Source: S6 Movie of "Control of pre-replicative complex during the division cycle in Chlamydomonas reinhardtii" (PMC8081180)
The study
The authors use temperature-sensitive mutants and fluorescently tagged proteins to study DNA replication proteins in the single-celled green alga Chlamydomonas, which grows through a long G1 and then divides several times in quick succession inside the mother cell wall.

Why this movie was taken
It follows a protein that is not part of the replication machinery, for comparison with tagged replication proteins. Ble-GFP is a bleomycin-resistance protein fused to GFP; unlike free GFP, it is known to be nuclear-localized. The cell carries cdc27-6, a mutation in a subunit of the anaphase-promoting complex, needed to pass from metaphase to anaphase. For time-lapse, cells arrested in G1 by nitrogen deprivation were put on agarose pads and imaged with a 63X objective at 33°C. Left panel: greyscale, apparently transmitted light. Right panel: colour overlay, with green presumably Ble-GFP and red presumably chloroplast autofluorescence; the paper does not give this movie's colour key, and the blue is unexplained. No clock or scale bar is visible in the frames seen; the frame interval for this movie is not stated.

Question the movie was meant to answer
Where is Ble-GFP in a cdc27-6 cell over time, and does its distribution change?

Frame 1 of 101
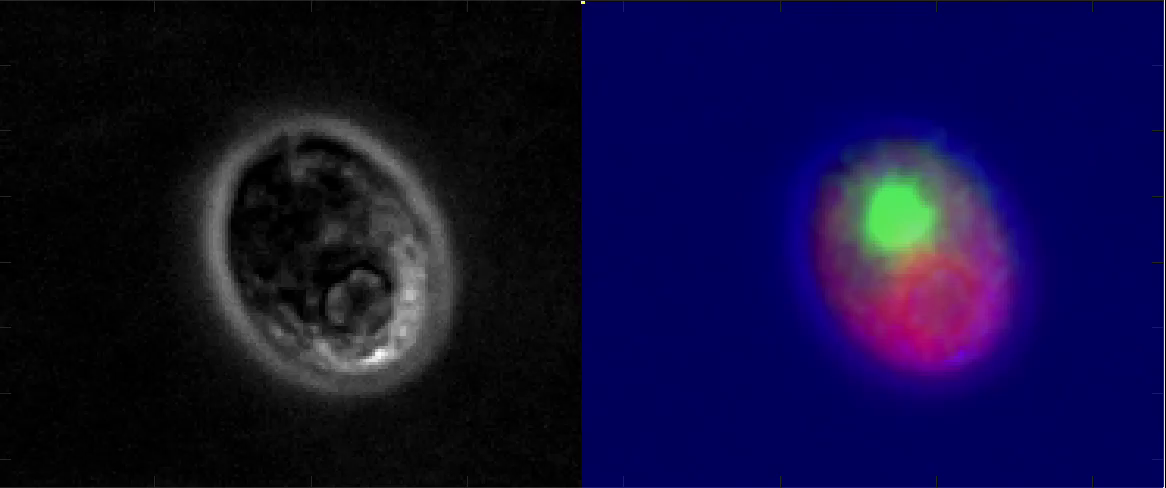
This is a single Chlamydomonas cell, a walled alga whose one cup-shaped chloroplast fills the base and sides and cradles the nucleus and cytoplasm toward the flagellar end. Here the chloroplast's presumed autofluorescence is strongest at the base, where transmitted light shows a round body with a refractile rim, most likely the pyrenoid (the carbon-fixing compartment) in its starch sheath.

Ble-GFP is concentrated in one compact, rounded body in the mouth of the cup, where the nucleus is expected. The much weaker signal around it could be a small cytoplasmic pool, autofluorescence or out-of-focus light. Ble-GFP has no role in replication, so it reports how the nucleus holds an ordinary resident protein.

Normally the cell grows through a long G1, then alternates rapid DNA replication and mitosis inside the mother wall. At 33°C, cdc27-6 should disable the anaphase-promoting complex, which marks securin and mitotic cyclins for destruction, so the cell should enter mitosis but stall before anaphase. The test is whether Ble-GFP stays nuclear throughout or redistributes at mitosis, a baseline for judging replication proteins.

For now the cell is undivided, with a single discrete nuclear signal and no cleavage furrow. That fits the G1 start set by nitrogen deprivation, although the frame cannot itself show DNA content.

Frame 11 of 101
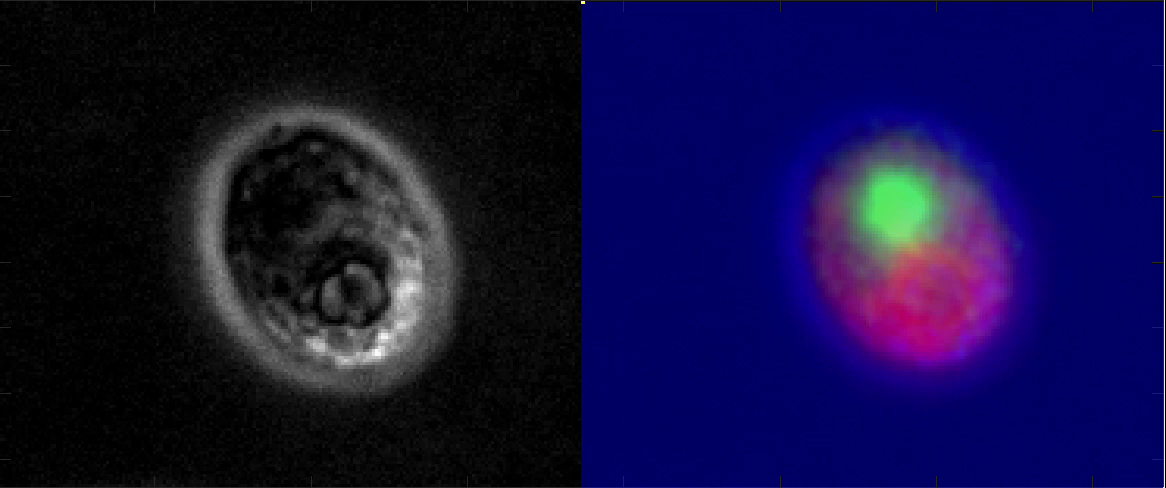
The cell is still in an interphase-like state, and its nucleus holds Ble-GFP steadily. The protein stays in one compact, rounded body in the mouth of the chloroplast cup, with only small wobbles in outline and no lasting spread into the cytoplasm. An intact nuclear envelope, with import or retention outpacing leakage, would explain this, though a steady picture cannot show whether individual molecules are exchanging.

The chloroplast keeps its basal position, and the round body within it consistently shows curved segments around a darker core. This strengthens its identification as a pyrenoid enclosed by starch plates. Small granules in the surrounding cytoplasm shift from frame to frame, which suggests a live cell, although slight focus changes could contribute.

No furrow has formed and the cell has not clearly enlarged. This fits early G1 after nitrogen deprivation, and the cdc27-6 block has probably not yet been tested, because APC loss should show only once the cell reaches mitosis.

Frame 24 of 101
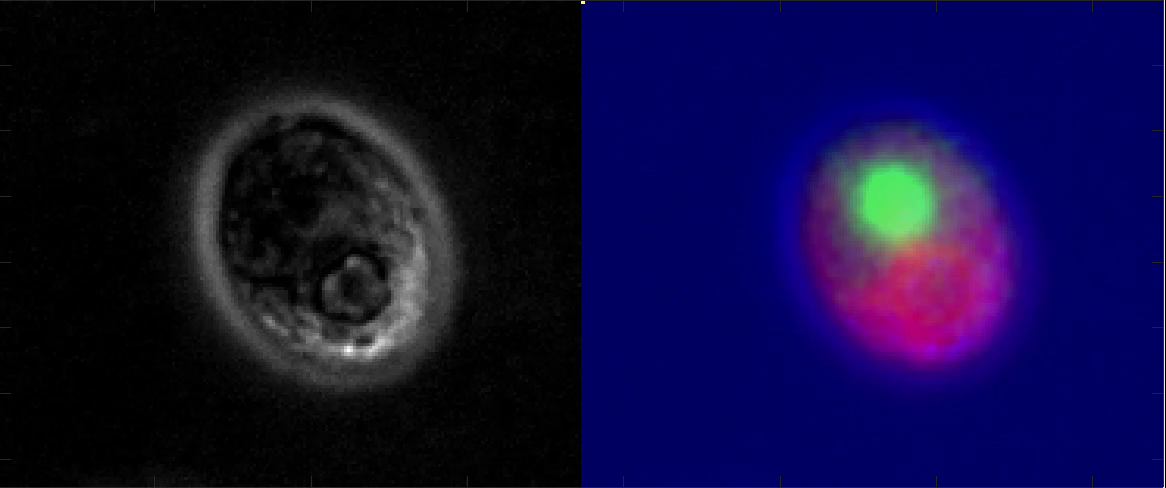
The cell remains undivided, and its nucleus still keeps Ble-GFP in one compact body at the mouth of the chloroplast cup. The nuclear signal looked smaller and less even partway through the interval, then became rounder and fuller by the end. The protein did not spread through the cytoplasm at the weak point, so this is not a release from the nucleus. The nucleus probably shifted slightly through the focal plane, though some new Ble-GFP synthesis and import could add to the later signal. Whether the nucleus itself has grown cannot be told from this, because a saturated signal also looks wider.

The pyrenoid keeps its place at the chloroplast base with its segmented, presumably starch, sheath, while the granules around it continue to rearrange. The cell body is beginning to enlarge, covering roughly 7% more area than at the start, as expected when a starved cell resumes G1 growth in fresh medium. No furrow has formed and nothing yet shows entry into mitosis, so growing G1 is the simplest reading and the APC requirement is still untested.

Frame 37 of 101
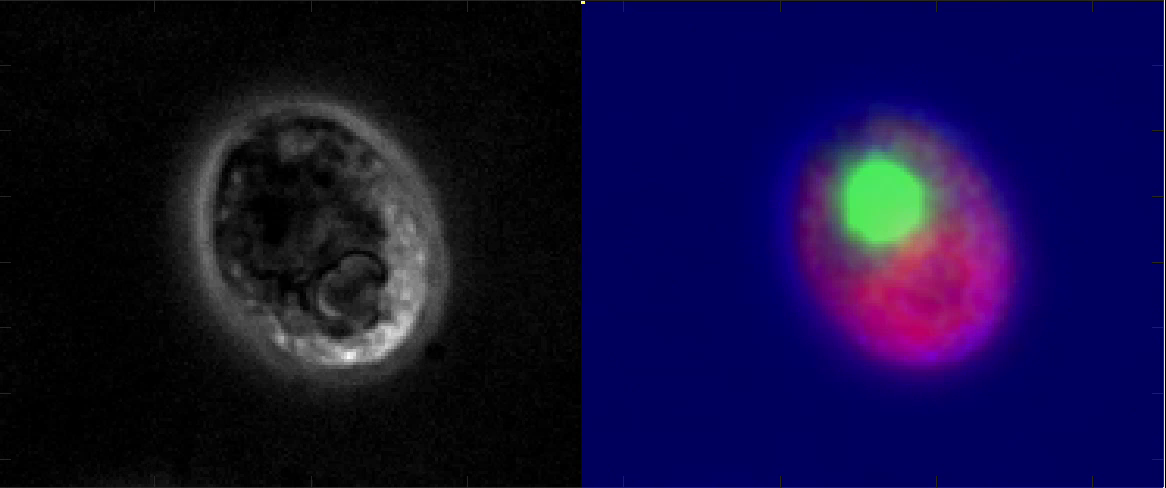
The cell is growing through interphase, and its nucleus keeps Ble-GFP in a single rounded body at the mouth of the chloroplast cup. The cell body now covers about 18% more area than at the start. The Ble-GFP body dips briefly around frames 29 and 33, then ends clearly broader than in the opening frames, by roughly 30%. Growth of the nucleus or accumulation of Ble-GFP would each produce this, and both fit a cell building up before division; because the signal is clipped at its brightest, the two cannot be separated. The companion Ble-GFP cell of the same study, which goes on to divide, shows the same gradual broadening of its nuclear signal before mitosis.

The pyrenoid's starch segments look different in the final frame, with smoother, more continuous arcs. A similar view appeared briefly near frame 31 and then reversed, so a small tilt or focal shift probably contributes.

Ble-GFP does not disperse, so the nucleus continues to retain it. No furrow is visible. Nothing here marks mitotic entry, although an undivided outline alone could not exclude a pre-anaphase block in cdc27-6.

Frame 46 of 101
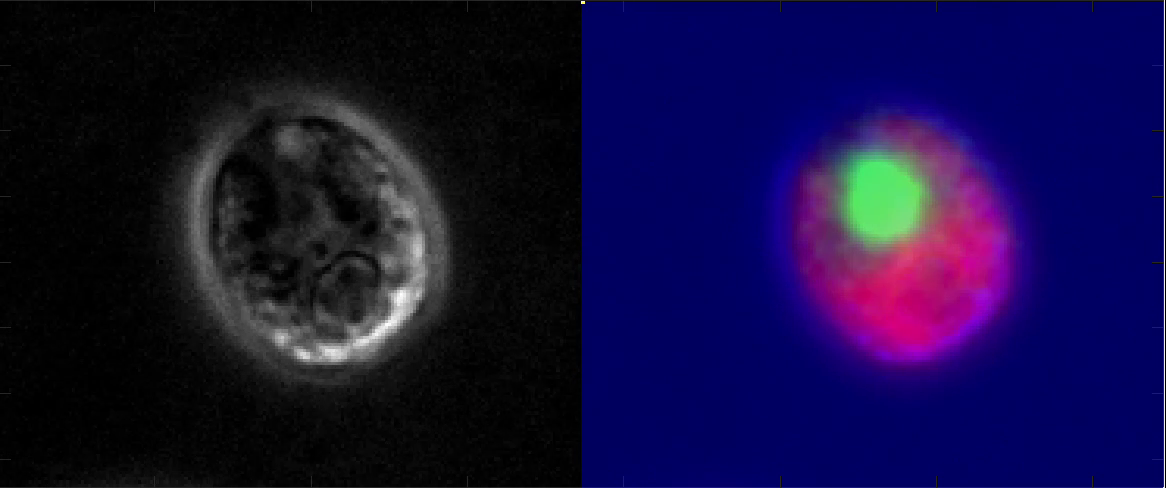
The nucleus goes on retaining Ble-GFP through this stretch, with no sign that its envelope has opened or that the cell has entered mitosis. Ble-GFP stays in one body at the mouth of the chloroplast cup. Its outline goes from round to slightly elongated and varies from frame to frame, which is more like a soft nucleus being jostled or tilted than directed reshaping, and its surrounding haze does not build up into a cytoplasmic pool.

The pyrenoid keeps its smoother, thin-arced outline for most of the interval, while dark, possibly vacuolar, areas stand out in the cytoplasm toward the end. In the last frame alone the chloroplast's presumed autofluorescence jumps by about a quarter while Ble-GFP dips. Two unrelated signals moving in opposite directions within one frame point to a tilt or focus change that favours the chloroplast, rather than to new pigment.

The cell is still undivided but has grown by about a fifth in area since the start, so it is in the growing phase of an extended G1 or approaching division.

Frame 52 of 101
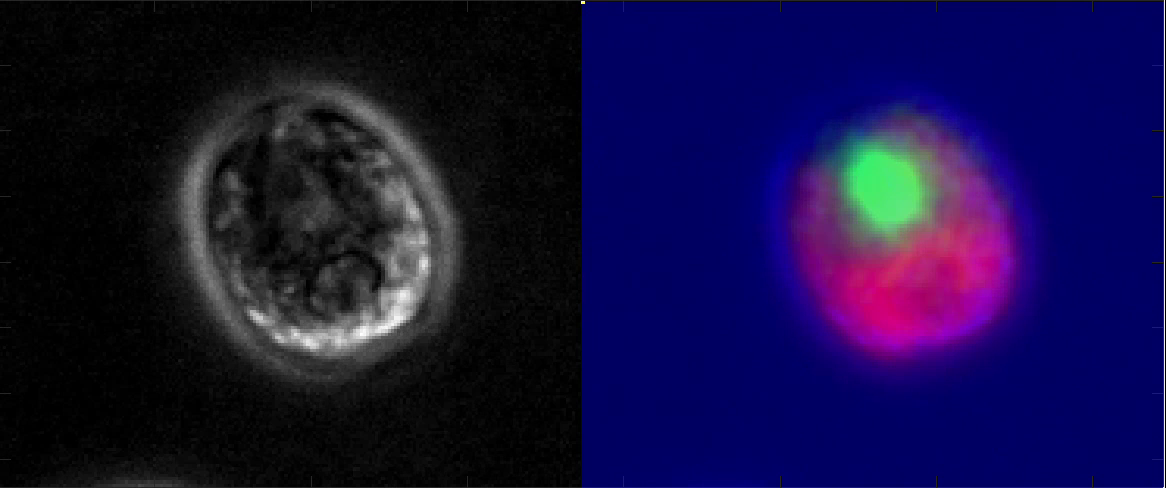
The nucleus remains intact and still retains Ble-GFP. The dimmer haze does not grow into a cytoplasmic pool, although the signal becomes smaller and elongated by the end and lies slightly closer to the mouth of the cup. Transmitted light intermittently shows a small dark round spot inside the area marked by Ble-GFP, clearest around frame 50. This is probably the nucleolus; if so, it favours interphase over a pre-anaphase arrest, because the nucleolus normally disperses as *Chlamydomonas* enters mitosis.

The chloroplast's sudden brightening at frame 46 was a one-frame event: its signal falls back by frame 47 and rises again only at frame 52, when Ble-GFP again dips. This repeated trade-off between the two signals fits the cell rocking through focus. The pyrenoid's thin-arced outline does persist, so its resettled orientation or a changed starch sheath is longer lived.

In the last frame the basal chloroplast margin looks flatter and a darker gap separates it from the outer rim. The protoplast may be pulling away from its wall, but a focal shift could do the same. No furrow has formed.

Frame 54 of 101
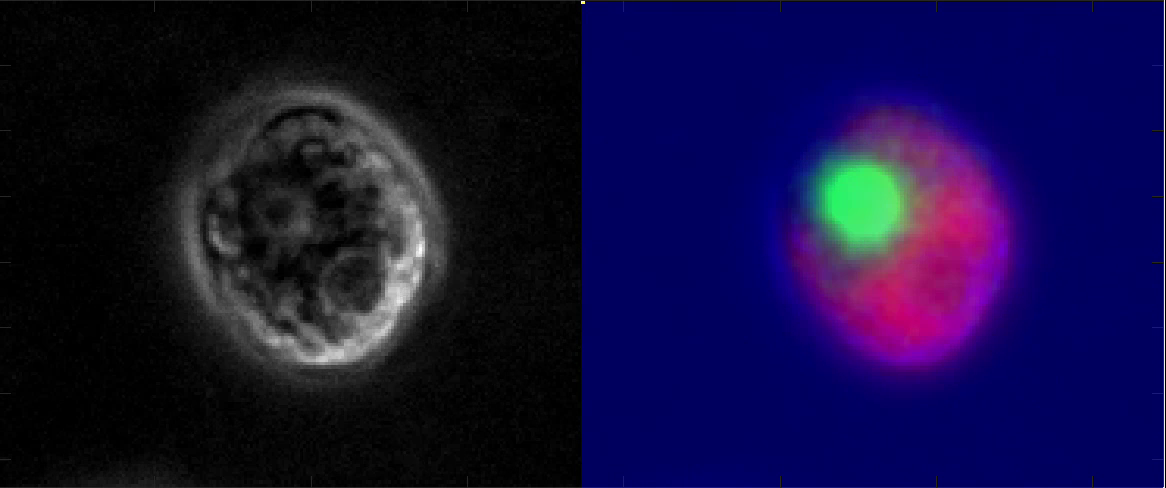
The protoplast is probably shifting and turning inside its wall, carrying nucleus and chloroplast with it. The flat basal margin rounds out again by frame 53 while a shallow flattening appears beside the cup's mouth; by frame 54 a dark arc lies under the wall at that end. The basal gap I noted at frame 52 was therefore not a lasting withdrawal. The nucleus moves toward one flank while the pyrenoid shifts slightly the other way, tilting the line between them by roughly 15 degrees.

*Chlamydomonas* protoplasts are known to rotate within the mother wall before dividing, so this could be preparation for division, but two frames of movement cannot exclude tilt or the cell jostling.

Ble-GFP stays confined, filling out from an elongated to a round body, most likely as the nucleus turns. A small dark-centred ring now lies within its area, supporting a persisting nucleolus and hence a nucleus not yet in mitotic arrest. No furrow is visible.

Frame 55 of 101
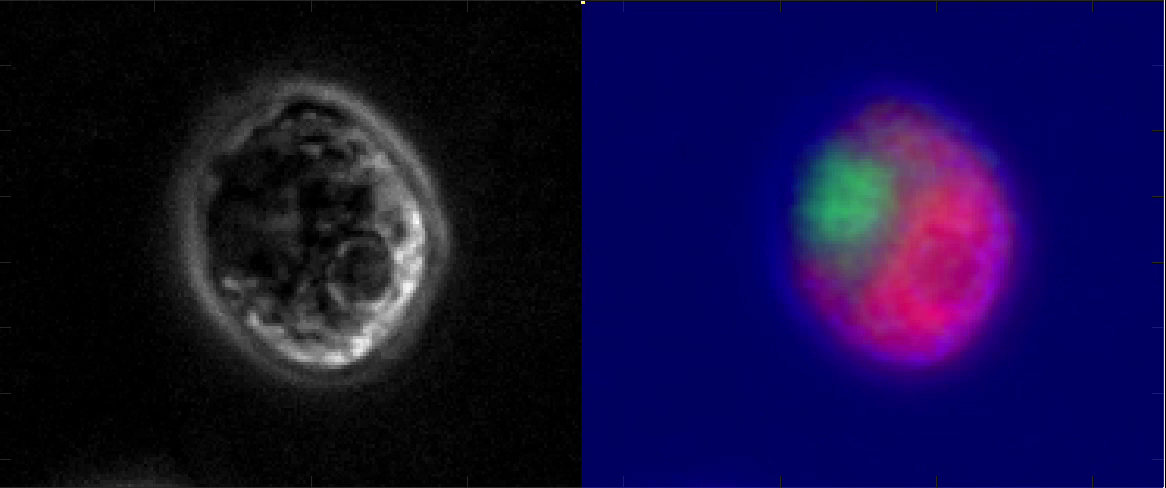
The nucleus is probably entering mitosis here: in one frame Ble-GFP drops from a bright, sharply bounded body to a dimmer, mottled patch with soft edges, its peak falling by at least 30%. At the same time the dark-centred ring I took for the nucleolus is no longer visible. Loss of concentrated signal together with the nucleolus fits mitotic entry, since the *Chlamydomonas* nuclear envelope is known to open at its poles and could let Ble-GFP leak out. The companion Ble-GFP cell supports this: its nuclear signal also softens abruptly just before its first furrow and disperses again before its second. APC loss should not prevent this step; other work shows cdc27-6 cells still split their poles and build a spindle at restrictive temperature [PMC9448001].

The rival explanation is that the nucleus moved out of focus as the protoplast kept turning. The patch does lie nearer the flank, and the cytoplasm gains only a slight signal so far. The pyrenoid remains crisp, so the whole cell has not defocused. In the dividing companion cell Ble-GFP returns to nuclei within one or two frames, so quick recovery in two bodies would mean mitosis completed; no recovery would mean the block holds.

The protoplast is more pointed at the cup's mouth, but has no furrow.

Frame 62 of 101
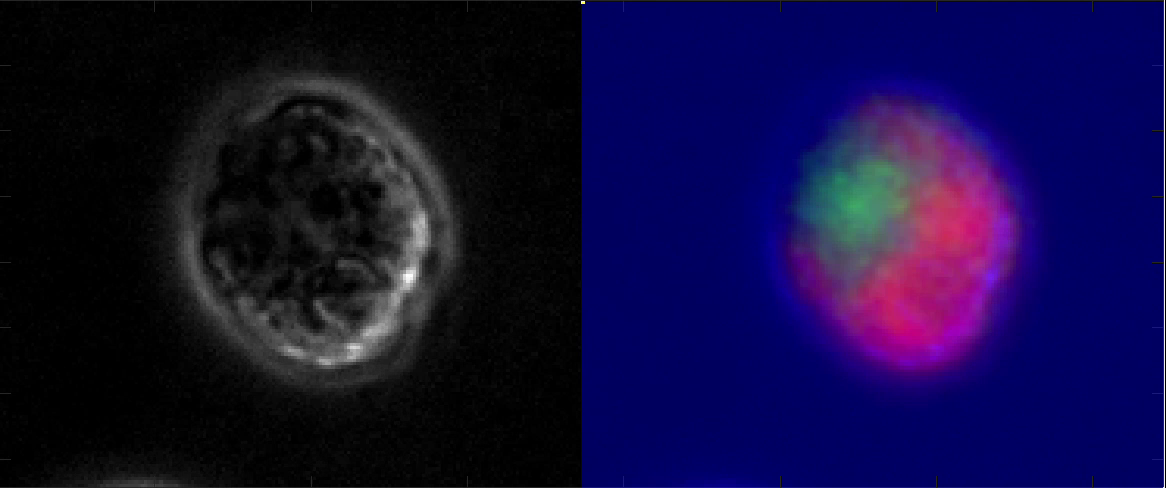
The nucleus no longer holds Ble-GFP as tightly as before, which fits mitotic entry and release of part of the protein. Ble-GFP firms into a rounded patch at frames 56–57 without regaining its former peak, then from frame 58 becomes dimmer and more diffuse, and ends mottled without a sharp edge. It still concentrates around the nuclear site, so any loss is partial. No nucleolus-like ring is evident. In the dividing companion cell the dispersed state lasts one or two frames; here it has lasted eight, as expected if the cell cannot leave mitosis. Other work finds that cdc27-6 cells keep a stable spindle for hours, against about four minutes in wild type [PMC9448001].

Movement probably adds to the pattern, because the pyrenoid's ring breaks up at frame 57 and returns as separate arcs by frame 60. Bleaching cannot explain the sudden onset, since the signal had been growing until then.

The protoplast also draws away from its wall, with a gap along the basal flank and a shallow indentation beside the cup's mouth, both persisting from about frame 60. The indentation does not deepen into a furrow, and the cell stays undivided. A cdc27-6 metaphase arrest is now likely, though no spindle or chromosomes are visible to confirm it.

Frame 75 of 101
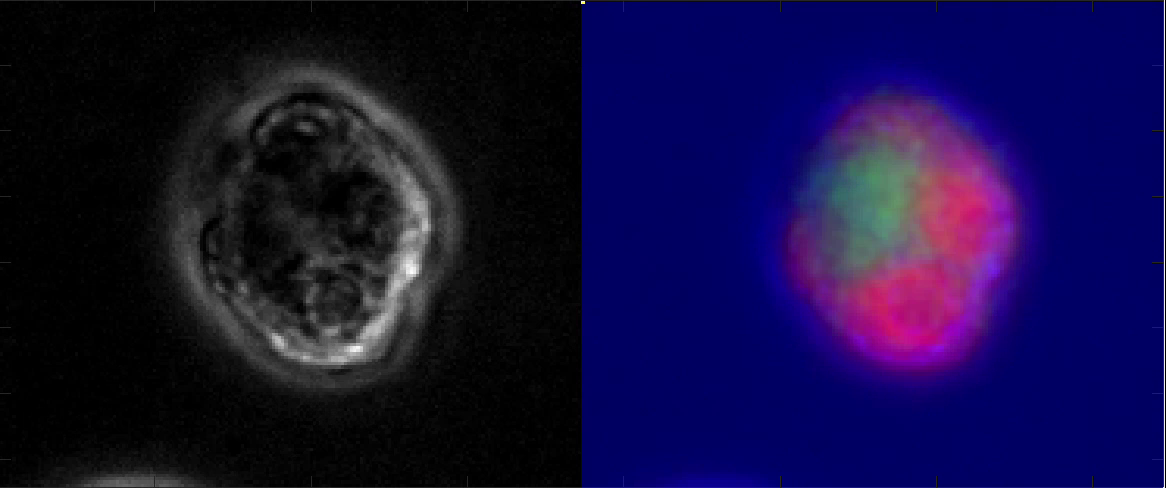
The nucleus still only partly confines Ble-GFP, consistent with a prolonged mitotic state. Ble-GFP firms up slightly around frames 64–66, then stays dim and mottled, ending as a broad, elongated patch reaching toward the chloroplast base. The patch has spread to roughly one and a half times its area just after the change, its peak keeps falling, and the weak signal over the rest of the cell is higher, yet the cell's total Ble-GFP signal hardly changes. That is what redistribution from nucleus to cytoplasm should look like, and bleaching alone should not; a lasting turn could still contribute. No second Ble-GFP body appears, so nuclear division is not evident.

The protoplast is changing shape within its wall. From about frame 71, it retracts beside the cup's mouth, making a broad concavity by frame 75, while a dent persists on the opposite basal flank. The chloroplast signal also begins to thin at that dent, between its side and basal lobes. In the companion cell that divides, the furrow also cuts the chloroplast from the side opposite the nucleus, so this could be an abortive attempt at the same step. Other work, however, saw no cleavage furrow in cdc27-6 cells [PMC9448001], and shrinkage or folding could look similar.

The pyrenoid remains single, its starch sheath again forming a nearly complete ring.

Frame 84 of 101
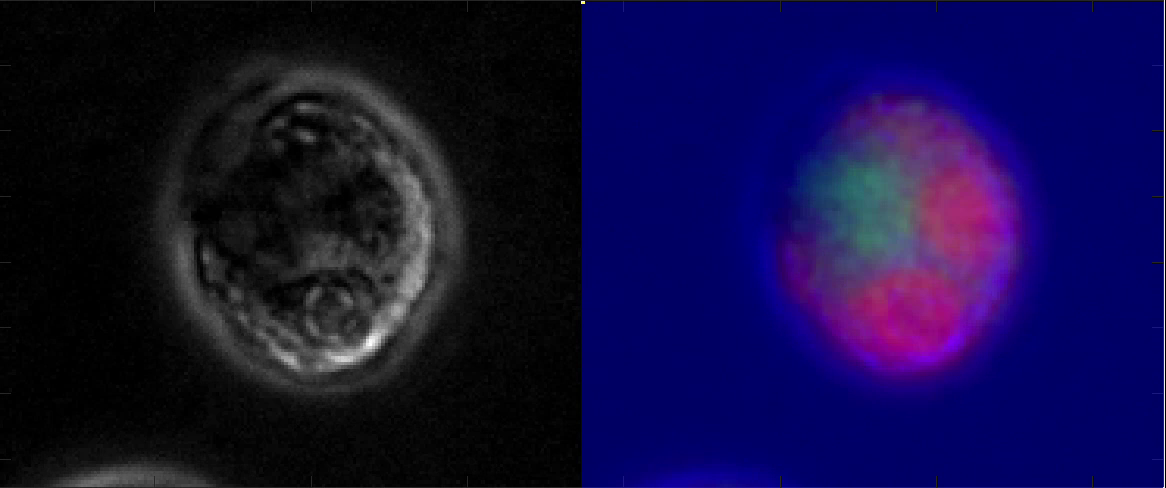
The nucleus stays in its weakened state: Ble-GFP remains one loose, mottled patch, briefly ragged at frame 78, and by frame 84 dimmer and drawn back toward the flank, no longer reaching clearly to the chloroplast base. No second body forms, so nuclear division is still not evident, as expected when anaphase is blocked without APC. The cell's total Ble-GFP signal is only starting to fall by the end, so spreading still accounts for most of the loss of contrast, with bleaching, focus or declining health perhaps now adding to it.

The protoplast rounds out along its basal flank, where the dent shallows from about frame 79 and is nearly gone by frame 84. A committed furrow should deepen, so the dent was a reversible shape change, or at most a failed attempt. The companion cdc27-6 cell carrying MCM4-Venus makes a similar dent in its chloroplast side and later smooths it out, so this may be a common feature of the arrest. The space under the wall beside the cup's mouth persists.

The chloroplast continues to thin where the dent was: its signal between the side and basal lobes falls from about four fifths to about three quarters of that in the lobes, although it does not split. The chloroplast may therefore be partly constricting or folding even without a furrow. Its single pyrenoid again shows distinct starch segments.

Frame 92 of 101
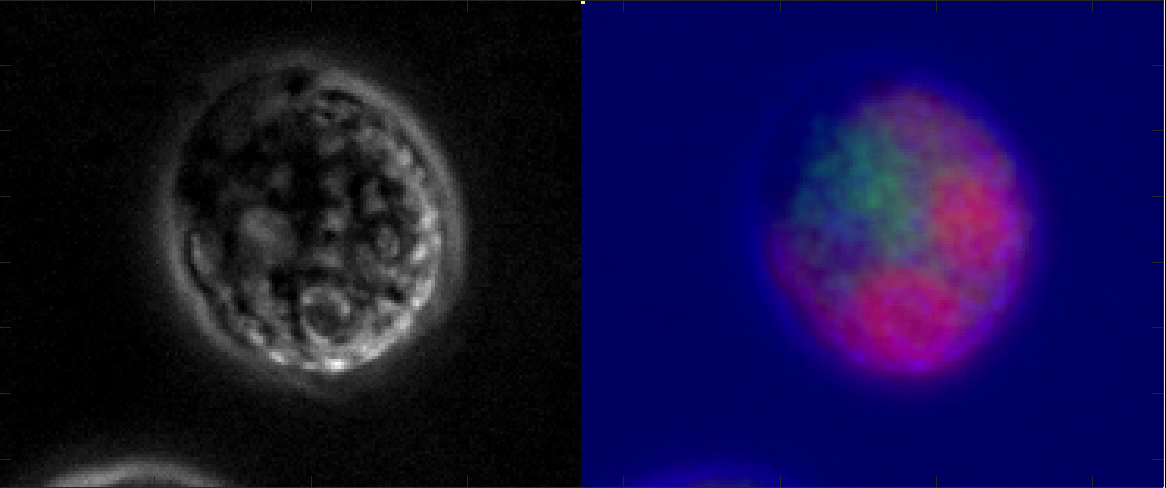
The cell is probably becoming vacuolated, so its late Ble-GFP pattern may reflect stress as much as a mitotic block. From about frame 87 pale rounded bodies appear in the cytoplasm. One on the flank below the nuclear site becomes large and prominent by frame 92, perhaps by swelling or fusion, though rising into focus could contribute. They could be vacuoles, or lipid or starch stores; transmitted light alone cannot tell. The companion cdc27-6 cell carrying MCM4-Venus also fills with large pale bodies late in its arrest, so this may be a late consequence of the block or of long imaging at 33°C.

Ble-GFP remains a single broad patch, dimmer than before and weaker toward the large pale body. Its uneven texture is at least partly noise in a weak signal, so it should not be read as a fine cytoplasmic mesh. The body may displace Ble-GFP-containing cytoplasm or deform the nucleus. No two separate nuclear bodies form, so nothing indicates anaphase.

The protoplast bulges slightly toward its wall along both flanks, consistent with mild swelling, and a small dark notch near the cup's mouth from about frame 88 does not become a furrow. The chloroplast and its single pyrenoid remain undivided, so organelle structure has not collapsed generally.

